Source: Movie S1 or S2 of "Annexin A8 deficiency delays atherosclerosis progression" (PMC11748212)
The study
The authors compare atherosclerosis-prone ApoE-/- mice with and without the gene for Annexin A8 (AnxA8), a calcium-dependent membrane-binding protein, and test what it does in the vessel wall, including how blood cells interact with the endothelium.

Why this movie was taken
It is most likely intravital imaging of a mesenteric venule, exposed through a laparotomy in an anaesthetised mouse fed a high-fat diet for 4 weeks. The venule was activated by superfusion with the calcium ionophore A23187 (10 µM). Injected rhodamine 6G labels circulating leukocytes and platelets (bright on a greyscale image). Only one field is shown. The file does not say whether the mouse is ApoE-/-AnxA8+/+ or ApoE-/-AnxA8-/-. The printed clock, read as minutes:seconds, runs from 00:00.000 to 03:31.105 over 219 frames, about 1 s apart on average. No scale bar is visible in the two frames shown.

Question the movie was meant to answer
How do labelled leukocytes behave in the activated venule over time, and how many, if any, roll along or stay attached to its wall?

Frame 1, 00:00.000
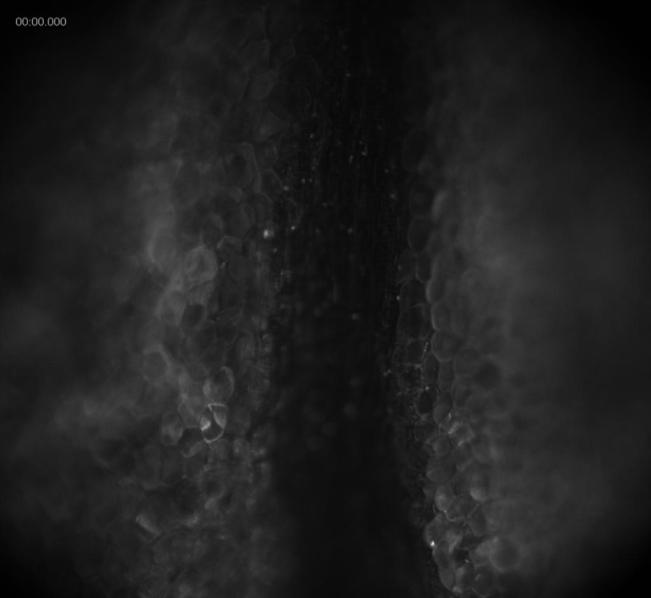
A mesenteric venule runs through a sleeve of fat, its lumen appearing as a broad dark channel because red cells and plasma carry little rhodamine 6G. The rounded, closely packed outlines on both flanks are most likely adipocytes, with faint dye in the thin cytoplasm around each lipid droplet. In leukocytes and platelets, rhodamine 6G accumulates mainly in mitochondria, so these cells stand out against the blood.

In other work, a calcium rise like that caused by A23187 makes endothelial cells fuse Weibel-Palade bodies with their surface, exposing P-selectin and releasing von Willebrand factor within minutes. Leukocyte PSGL-1 then binds P-selectin, slowing cells into rolling; integrins can arrest them. In cultured endothelium, AnxA8 helps keep CD63 at the surface, which stabilises P-selectin there, so its loss should weaken capture. This mouse's genotype is unknown.

At clock zero the venule holds only scattered labelled cells and no continuous lining of them. Small sharp points, perhaps platelets or small leukocytes, are concentrated in one stretch of the lumen, with a brighter one beside the wall. Farther along, larger dim, rounded spots are probably leukocytes outside the focal plane. One frame cannot separate flowing, rolling and attached cells, nor show whether the ionophore has acted yet.

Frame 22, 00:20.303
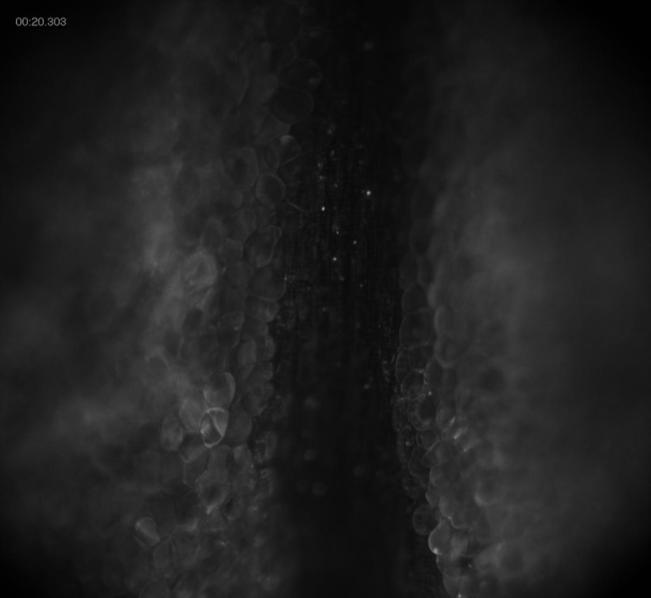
Leukocytes are probably rolling along this venule: several labelled cells can be matched tentatively between successive views, all advancing the same way, from the stretch of dim rounded cells toward the stretch of sharp points. They cover roughly a tenth of the lumen's width per second while the neighbouring adipocytes hold their places. Blood-borne cells in venules usually travel many times faster, so short-lived bonds, probably P-selectin with PSGL-1, seem to be braking these. Those over mid-lumen may be rolling on the wall nearest or farthest from the objective.

The bright cell beside the wall at clock zero appears to have moved on, and others passed along the same edge, so it was not firmly attached. No cell in the lumen clearly stays put. Brightness and apparent number vary as cells and tissue shift in focus, so recruitment has not clearly risen. Rolling alone does not show an ionophore response, since surgical exposure can itself mobilise P-selectin.

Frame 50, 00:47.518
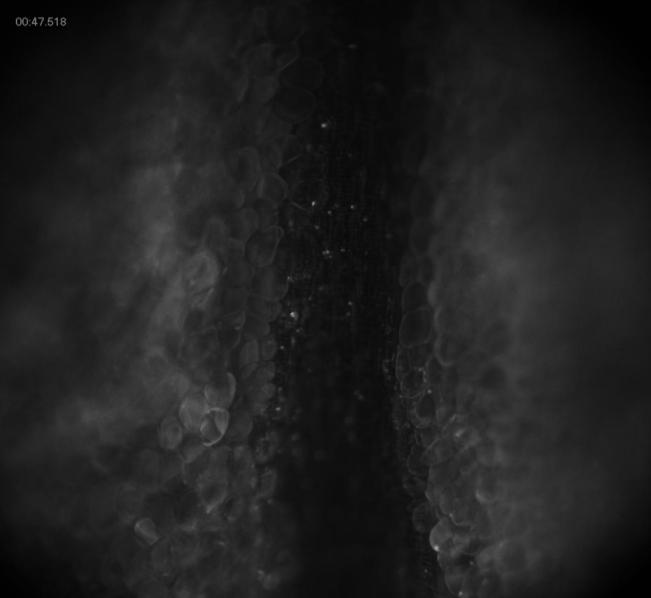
Leukocytes keep rolling along the venule, and the tentative matching is now firmer. One bright cell can be followed through several views in the same direction, at a fairly steady tenth of the lumen's width per second. A neighbour seems to advance about a third more slowly, as expected if each cell's speed depends on how many selectin bonds are forming and breaking at its rear, though drag and distance from the wall could also differ.

Labelled cells now also dot one edge of the lumen, including a bright one, but these appear to be new arrivals passing along the wall, not cells that have stopped. A faint cluster of specks on that same wall does recur in one place; it could be a few attached platelets or simply tissue. No leukocyte clearly arrests, so firm integrin adhesion is not evident. The somewhat fuller lumen is within the fluctuation between neighbouring views, so it does not show that A23187 has increased capture.

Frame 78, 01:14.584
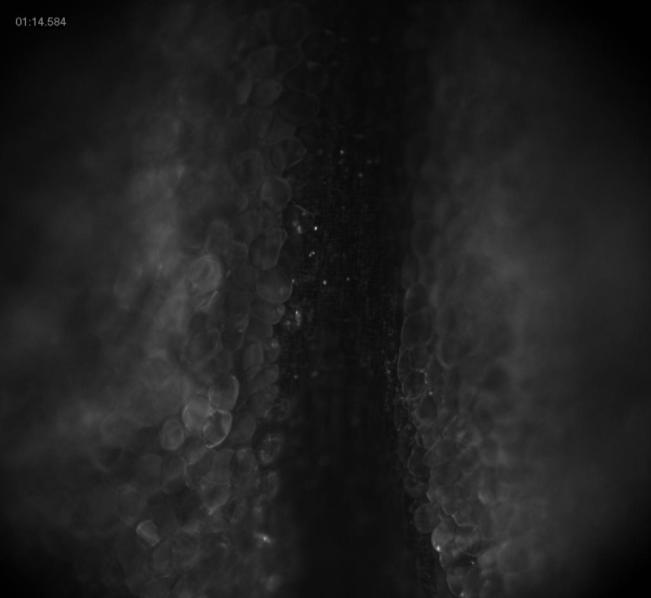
Leukocytes continue to pass along the venule without accumulating, so the wall is probably still supporting brief selectin tethering, not firm integrin arrest. The bright cells beside the wall at 00:47 have rolled away, and different ones have since passed along both edges. Across the cells that can be followed, rolling averages about 0.06 lumen widths per second, with the faster ones near 0.1, much as in the previous interval. Sharp cells over the lumen were most numerous around 01:00 and have fallen by roughly a third by 01:14. Because all of them keep moving, this looks like a passing group of rollers and not cells released from the wall, though shifting focus contributes.

One cell over the fat at the margin looks drawn out along the vessel axis for a single view around 01:01. Other cells moving at similar speed stay round in that view, and cells crossing the same adipocyte flare at other moments, so the droplet is probably distorting the image. A quick step between bonds is less likely.

That such cells are seen over the fat suggests that adipocytes overlap the venule's margin, or that a small vessel runs alongside. Specks among the adipocytes on the opposite flank stay fixed throughout. They are probably in the tissue, though attached platelets remain possible for those right at the lumen edge.

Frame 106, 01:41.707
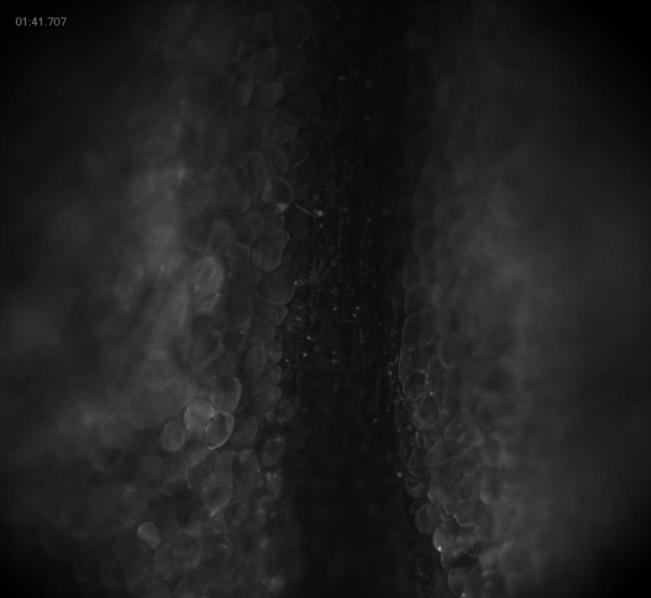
Leukocytes still roll without accumulating, and one continuous track now shows rolling along the venule's margin. An exceptionally bright cell over the fat at 01:14 advances along the flank in the same direction as the luminal cells, and can be followed through almost every view to 01:41, where it is still moving but dim. It averages about a tenth of the lumen's width per second, slows to nearly half that around 01:20, then speeds up. Such unevenness suits selectin bonds forming and breaking, but part of it may be apparent, since the cell's image hops as it passes from one overlying adipocyte to the next.

The cell's sharp brightening and fading is probably optical: adipocyte lipid droplets can bend and focus its light. It nevertheless outshines other cells taking the same route, so a larger or more strongly labelled cell, or a small clump, is also possible. Its speed favours adipocytes overlapping the venule's margin over a separate small vessel.

By 01:41 several sharp cells again lie over mid-lumen, within the earlier fluctuation. The specks at the opposite edge largely persist, so a few attached platelets remain possible, but no leukocyte clearly arrests. An ionophore-driven increase in recruitment is still not evident.

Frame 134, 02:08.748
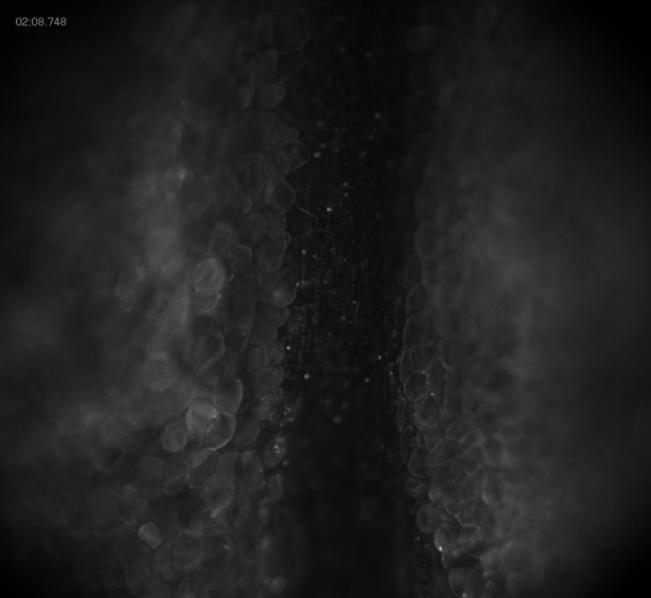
Leukocytes keep rolling without arresting, and three matches over the last five seconds give more speeds. Beside opposite edges of the lumen, two sharp cells advance about 0.08 and 0.06 lumen widths per second, and a dim rounded cell over mid-lumen advances about 0.08. This spread suits each cell holding a different, changing number of selectin bonds, though local flow may also differ.

Another dim rounded cell sharpens into a bright point as it advances. This supports the earlier guess that the dim spots are leukocytes outside the focal plane, and that the two stretches differ in focus, not in cell type.

The exceptionally bright margin cell first seen at 01:14 is still rolling: the bright spot at 01:41, the streak at 01:46 and the large oval at 01:55 all lie on its path, at about a tenth of a width per second. It therefore crosses nearly the whole length of venule in view in about 40 seconds without arresting, its shape changing from one overlying adipocyte to the next, probably by droplet distortion.

More labelled cells lie over the lumen by 02:08 than at 01:41, but no more than at about 01:00, and all of them move. Specks on the opposite edge stay put, but no leukocyte does. Without lasting accumulation, the movie still shows no clear ionophore-driven rise in capture.

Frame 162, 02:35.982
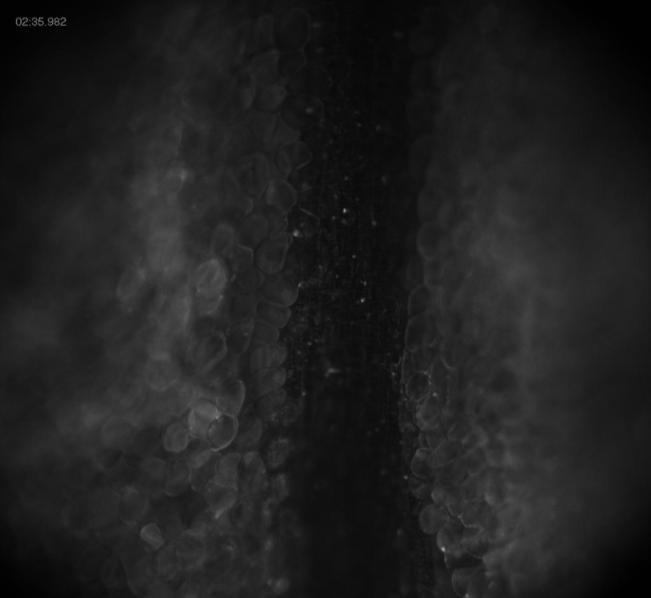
Leukocytes are still rolling, and some now brake noticeably without arresting. One can be matched across the whole interval: a dim rounded cell over mid-lumen at 02:08 that sharpens as it advances, which strengthens the view that the dim spots are out-of-focus leukocytes. It speeds up to about 0.1 lumen widths per second near 02:15, then slows to roughly 0.03 by 02:35. A second mid-lumen cell, also sharpening as it comes, slows from about 0.09 to 0.05 after 02:22. The two brake in different stretches of the venule, so no single sticky patch accounts for both. Added selectin bonds, probably P-selectin with PSGL-1, could cause this, but a fall in flow could too.

Beside one edge, one leukocyte starts behind a slower neighbour at 02:08, draws level about 02:14 and is ahead by 02:15. Such close neighbours should feel similar flow, so differing bond numbers become more likely, although the overtaker lies slightly nearer mid-lumen.

A cell flaring at the margin at 02:17 moves on as an ordinary spot by 02:22. No leukocyte clearly sticks or accumulates, so a rise in capture remains unproven.

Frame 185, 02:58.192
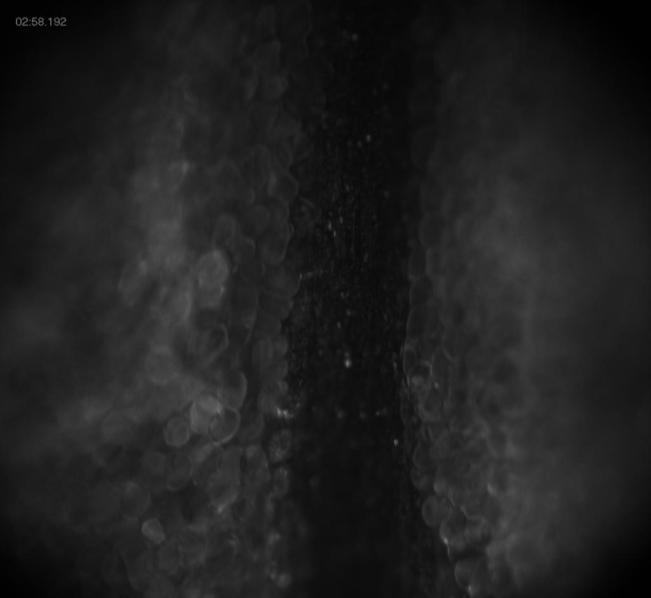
Leukocytes keep rolling, but single cells now nearly stall and then move on, which fits cell-by-cell bonding. One mid-lumen cell, followed through the whole interval at an average of about 0.06 lumen widths per second, creeps at about 0.02 from 02:40 to 02:43. A neighbour within a few cell widths had itself stood almost still from 02:37 to 02:39, then drew away at about 0.1 while the first was creeping. Another cell farther ahead also slows near 02:41, but rollers as a group hardly change pace then, so a shared dip in venular flow is a poor explanation. Strong selectin tethers, probably P-selectin with PSGL-1, forming and then failing one cell at a time fit better. Such near-stalls are more frequent than in earlier intervals, yet each one ends in renewed rolling.

An oval smear at mid-lumen at 02:35 resolves by 02:45 into at least three leukocytes rolling close together. They remain neighbours until about 02:56 while their spacing changes, so they are not one rigid clump.

Different cells flare in turn as they cross the same adipocytes at the margin around 02:50 and 02:54, as expected if the droplets act as lenses. The whole tissue jumps at 02:58, probably with breathing or gut movement, so final speeds are unreliable. The specks at the opposite edge remain, but no leukocyte clearly arrests.

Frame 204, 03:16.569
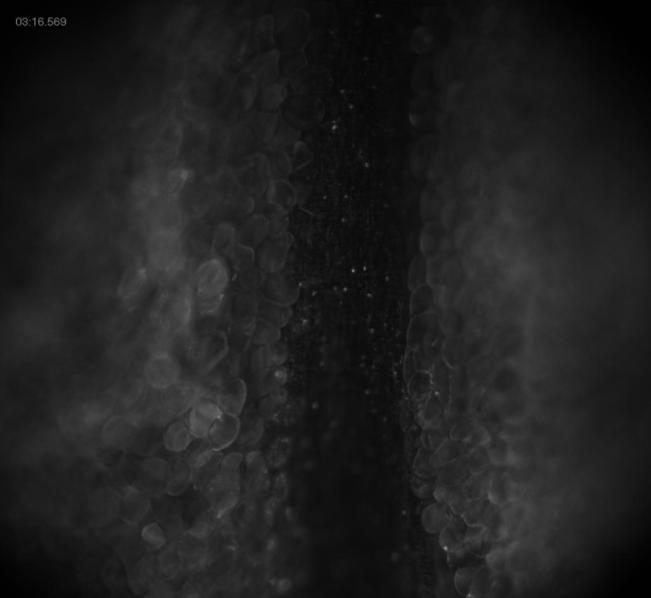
Leukocytes keep rolling, and neighbours still change speed independently, as expected if bonds form and break cell by cell. From 03:07 two sharp cells travel side by side over mid-lumen at about 0.05 lumen widths per second. The one that starts slightly behind draws level at about 03:13 and then leads, and both slow to about 0.03 until 03:16. Another cell, nearer one edge, tentatively speeds up from about 0.05 to 0.09 over those last few seconds, so a dip in flow shared by the whole venule cannot explain both. Differing numbers of selectin bonds are more likely, though local flow may vary.

Overall, however, rolling has slowed: the typical cell now covers about 0.05 lumen widths per second, against about 0.06 over the first hundred seconds. More engaged P-selectin or slower venular flow could each produce this drift.

At the margin, the spread patch from 02:58 becomes a compact bright spot farther along by 03:01, as expected if adipocyte droplets distort a passing cell.

One point at the lumen edge on that side holds still throughout, shifting only with the tissue. It could be an attached platelet or part of the tissue. No leukocyte clearly arrests or accumulates.

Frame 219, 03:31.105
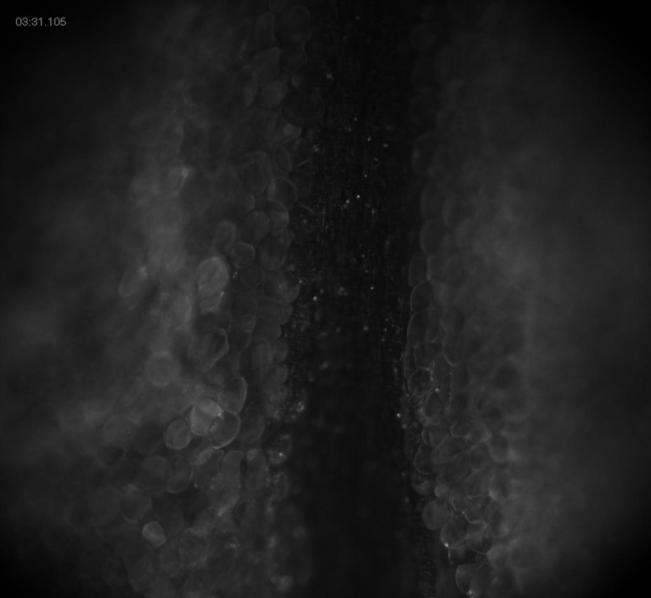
Leukocytes are still rolling as the recording ends, and one pair gives the clearest sign yet of cell-by-cell bonding. Two neighbours beside the lumen edge can be matched through the interval. The rear cell nearly catches the front one by 03:21, drops back until 03:26, then passes it by 03:30, averaging about 0.08 lumen widths per second against 0.05. The overtaker lies slightly nearer mid-lumen, where flow may be faster, but position alone cannot explain why it temporarily fell behind. Changing numbers of selectin bonds, probably P-selectin with PSGL-1, fit better.

Rolling as a whole is now at its slowest. The typical cell covers just under 0.05 lumen widths per second, and cells spend about a fifth of their steps below 0.03, against a few per cent in the first two minutes. The brakes are thus stronger or the flow weaker, but near-stalls still end in renewed rolling.

At the opposite margin, spots flaring under the adipocytes fit a cell moving at about 0.1. The fixed edge point persists, still perhaps a platelet or tissue. Over three and a half minutes no leukocyte clearly arrests. The gradual slowing could be an ionophore effect on selectin display, but without a flow measurement or a baseline neither that nor the AnxA8 genotype can be inferred.

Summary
A mesenteric venule embedded in fat carries rhodamine 6G-labelled leukocytes, which most likely roll along its wall throughout. Cells followed from view to view all advance in one direction, mostly at about 0.03–0.1 lumen widths per second, far slower than blood usually moves in venules. In mouse cremaster venules, surgical exposure alone induces P-selectin-dependent rolling, at about 33 µm/s where centreline blood moves above 1,000 µm/s (PMC3102115). P-selectin is clustered at the endothelial surface by CD63 (PMC6166140), and CD63 reaches Weibel-Palade bodies by a route that needs AnxA8 (PMC11040351). None of these molecules is visible here.

Rolling slows gradually. The typical cell covers about 0.06 lumen widths per second until about 01:40 and just under 0.05 in the last 15 seconds, and near-stalls grow from a few per cent of steps to about a fifth. The slowing is not a stop shared by all cells: around 02:40 one cell crept while its close neighbour sped away, and pairs changed order near 02:15, 03:13 and 03:30. One very bright cell rolled along the margin from 01:14 to 01:55 without arresting. Cells were replaced continually, with no lasting attachment.

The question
The movie answers it largely. Labelled leukocytes roll, about 10 to 20 of them sharp over the lumen at once, and none clearly stays attached to the wall. Somewhat more are in view late on, but rolling cells pass a given level at no clearly higher rate, so slower transit, with focus, may explain the extra cells. The companion recording from the same paper shows what attachment looks like: many bright cells there hold one place, and some stop or let go during the recording. The difference would fit weaker adhesion in this mouse, but the genotypes are not stated and each recording shows a single vessel. Free-flowing cells may be too fast to record, so the rolling fraction is unknown. Without a baseline or a flow measurement, an effect of A23187 cannot be shown.

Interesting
1. Rolling slows over three and a half minutes while neighbours still speed up and brake independently. Growing P-selectin display after A23187 could do both, but falling venular flow could cause the slow trend. I am confident of the slowing, not of its cause. Tracer beads with faster imaging would separate flow from bonding, and P-selectin blockade should abolish the rolling.

2. Specks along the lumen edges, and one brighter fixed edge point, are present from the first half minute and do not clearly multiply; most sharpen as focus improves. This argues against platelets steadily collecting on released von Willebrand factor, though some could have attached before the recording. They may simply be tissue. My confidence is moderate. Labelled anti-GPIb and anti-von Willebrand factor antibodies, with a pre-ionophore recording, would decide.

3. Cells along the margin flare, spread and hop (01:01, 01:14–01:55, 02:50–02:54), with different cells flaring at the same adipocytes. Overlapping droplets probably act as lenses, which would bias brightness-based counts and local speeds. I am fairly confident, though a clump remains possible for the brightest cell. Confocal stacks with a lipid dye would test this.

